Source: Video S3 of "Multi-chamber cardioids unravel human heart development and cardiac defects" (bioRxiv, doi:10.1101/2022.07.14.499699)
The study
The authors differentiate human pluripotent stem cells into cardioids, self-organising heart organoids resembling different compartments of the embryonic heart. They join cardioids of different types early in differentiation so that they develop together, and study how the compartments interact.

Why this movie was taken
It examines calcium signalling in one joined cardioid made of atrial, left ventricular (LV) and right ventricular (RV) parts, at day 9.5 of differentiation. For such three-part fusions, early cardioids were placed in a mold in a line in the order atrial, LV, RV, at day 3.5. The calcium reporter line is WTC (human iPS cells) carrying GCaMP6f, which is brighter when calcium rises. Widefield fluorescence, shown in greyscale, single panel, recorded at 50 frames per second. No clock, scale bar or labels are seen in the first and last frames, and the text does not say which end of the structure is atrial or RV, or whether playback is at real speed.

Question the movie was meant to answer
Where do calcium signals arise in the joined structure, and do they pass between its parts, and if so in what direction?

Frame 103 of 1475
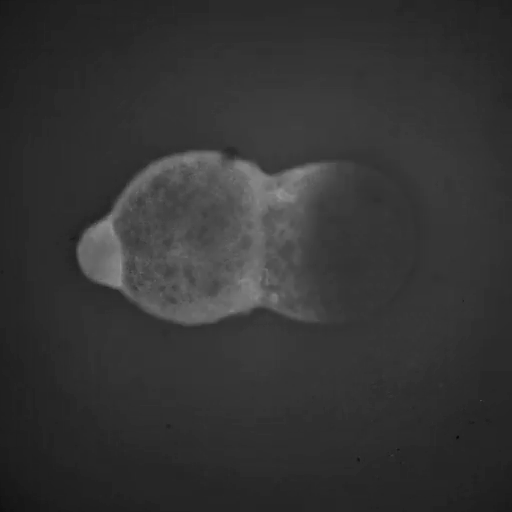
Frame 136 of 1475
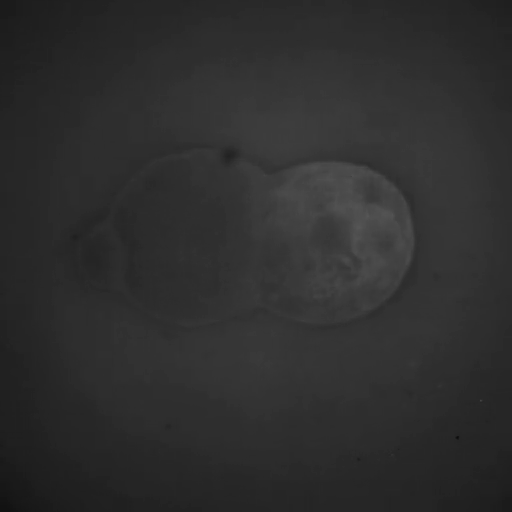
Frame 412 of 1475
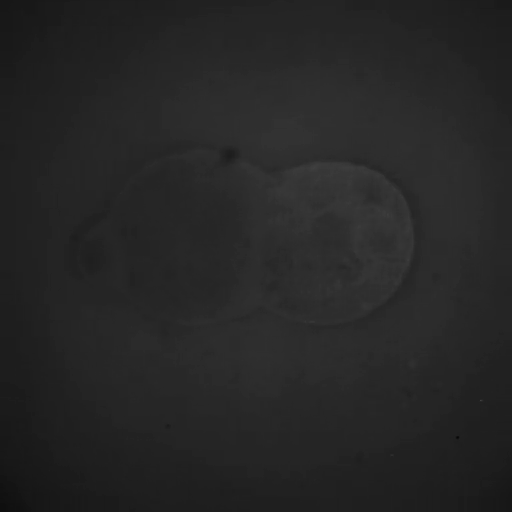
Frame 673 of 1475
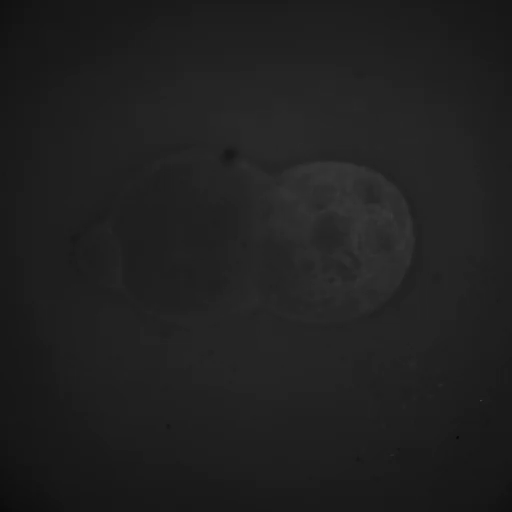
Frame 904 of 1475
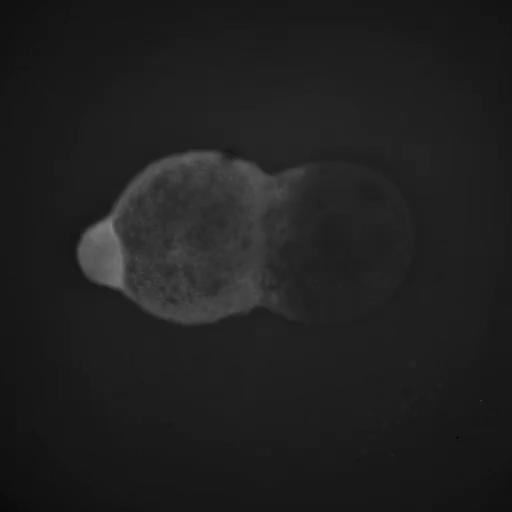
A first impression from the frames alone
The leading site lies at the cap's border with the middle body, and the cap's outer tip is excited after it. Seen: in frames 496, 1033 and 1323, as in the first beat, GCaMP6f is high on the cap's inner side and weaker at its free tip, so activation runs backward into the cap as well as forward into the middle body. The site is the same in the beats inspected closely. Established: pacemaker activity in the embryonic heart normally sits at the inflow end, away from the ventricle, although atrioventricular canal cells can also pace. Inference: the dominant pacemaker could be border cells with junction-like or canal-like identity created by the fusion, rather than ordinary atrial cells at the free end. A pacemaker deep in the cap, or thin tissue at the tip that simply looks dimmer, could give a similar picture.

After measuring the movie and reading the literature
Beat starts near atrial-ventricular seam, not free tip
In this one fused mini-heart all ten recorded beats start at the same small spot inside the atrial bud, nearer the ventricle than the free tip, so the tip is excited some 20-40 ms later; the paper's own timing map already shows that spot, and why it lies there is untested.

The cause of the pattern could not be tested here, and there is one fused specimen. What can be said is where its beats begin.

The atrial end is the small cap at the left, as labelled in Fig S5G. After scaling each pixel to its own transient, the earliest tissue in all ten beats is one compact spot in the upper part of the cap, towards the ventricle. It hardly moves, whether timing is read at 30% or 50% of the rise, shifts by a few pixels at most at 70%, and stays put under lighter or heavier smoothing. Calcium then rises outward in rings, forwards into the LV and backwards to the free tip. The outer cap trails by about 22-42 ms, and no part of it leads in any of the ten beats. A synthetic beat in which everything rises together, with the real brightness differences, gave lags below 1 ms, so a thin dim tip does not explain it. Frames were decoded every 60 ms, so these lags are interpolated.

The spot is near the border, not on it: about 8 px inside, perhaps 25-30 um. Timing follows distance from the spot (rho 0.98-0.99) far better than distance from the border (0.25-0.41), and the lower border fires about 27 ms later. This is a focus, not an active seam.

The idea that fusion made canal-like pacemaker cells remains open but unsupported. Some 24-26% of the visible cap is equally close to the border, so a single specimen could look like this by chance. One unfused atrial cardioid (Video S1) starts 4 of 11 beats at an interior focus and 7 at an edge, so an interior start needs no ventricle. In the other direction, the site here stayed fixed for ten beats while S1 switched. One specimen of each cannot explain that. No figure opened stains a fusion for TBX2, TBX3 or HCN4, and widefield imaging hides depth.

The source paper already holds the pattern. My map, rotated, matches Fig 5G by eye, with the pale early patch in the cap beside the LV and a later tip. The text reports a single origin and atrial pacing by day 9.5, and the passages read do not remark on position within the atrial part. What is added is the count over ten beats and the measurements. Zebrafish embryos start the beat from fewer than ten cells at the inflow side; a linear fusion has no defined inflow pole (inference), so the comparison is loose.

The useful next test is to map origins in the other day-9.5 fusions and ask whether they hug the seam more often than about one in four.

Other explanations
1. Border or canal-like pacemaker cells made by the fusion (about 12%). For: nearness to the seam; fixed site in 10/10 beats; AVC cardioids beat faster than atrial at day 9.5 (Fig 4B). Against: one spot 8 px inside the cap rather than a band; lower border fires 27 ms later. Untested: no TBX2, TBX3 or HCN4 staining of a fusion in the figures opened; TBX2/TBX3 staining in Fig 3J is of single cardioids, and TBX2 signal is visible in the atrial one too.
2. Deep or overlapping source seen in projection, true distance from the seam unknown (about 15%). For: widefield only; the apparent border is a projected line. Against: compact concentric isochrones. Not excluded.
3. Dim tip or other display artefact (<3%). Against: normalised maps, three thresholds, three smoothings, flat null. A narrow late rim at the outline is probably blur or motion.
4. Electrical loading by the LV would be expected to push the leading site away from the ventricle (inference), so it does not explain the site.

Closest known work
Nearest: source preprint 10.1101/2022.07.14.499699 (opened), same specimen, Fig 5G shows the same site for one beat. Left as new: only the count, i.e. same site in 10/10 beats, and its measured distance and tip lag.
PMC11035500 (opened): highlight of the published version; atria come to dominate pacing; no sub-atrial site in passages read.
PMC5747520 (opened): zebrafish at 52 hpf, fewer than 10 cells start the beat at the inflow side; same focal start, different place.
PMC13510660 (opened): review of atrial-AVC-ventricular assemblies with fast-slow-fast conduction; AVC part deliberately added; no seam leading site in passages read.
PMC4244803 (opened): sinoatrial node source-sink review; general theory.

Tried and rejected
First map cropped off the upper cap and missed the site; redone. Amplitude artefact: rejected. Threshold or smoothing dependence: none. Border-wide activation: rejected. First chance estimate (28%) used a mask that spilled into the LV; clean masks give 24-26%. No identical consecutive decoded frames.
Went against a seam reading: lower border late; about a quarter of the cap equally close; interior focus without a seam in S1.
Went against the plain-chance reading: site does not wander in 10 beats while S1 switches.
Limit on S1: its 2nd-98th percentile activation spread is 2.3-2.9 frames, under one decoded interval; the two patterns are clear but fine positions are not.
Searches found no paper on a leading site at a fusion seam; they cover open titles and abstracts only.

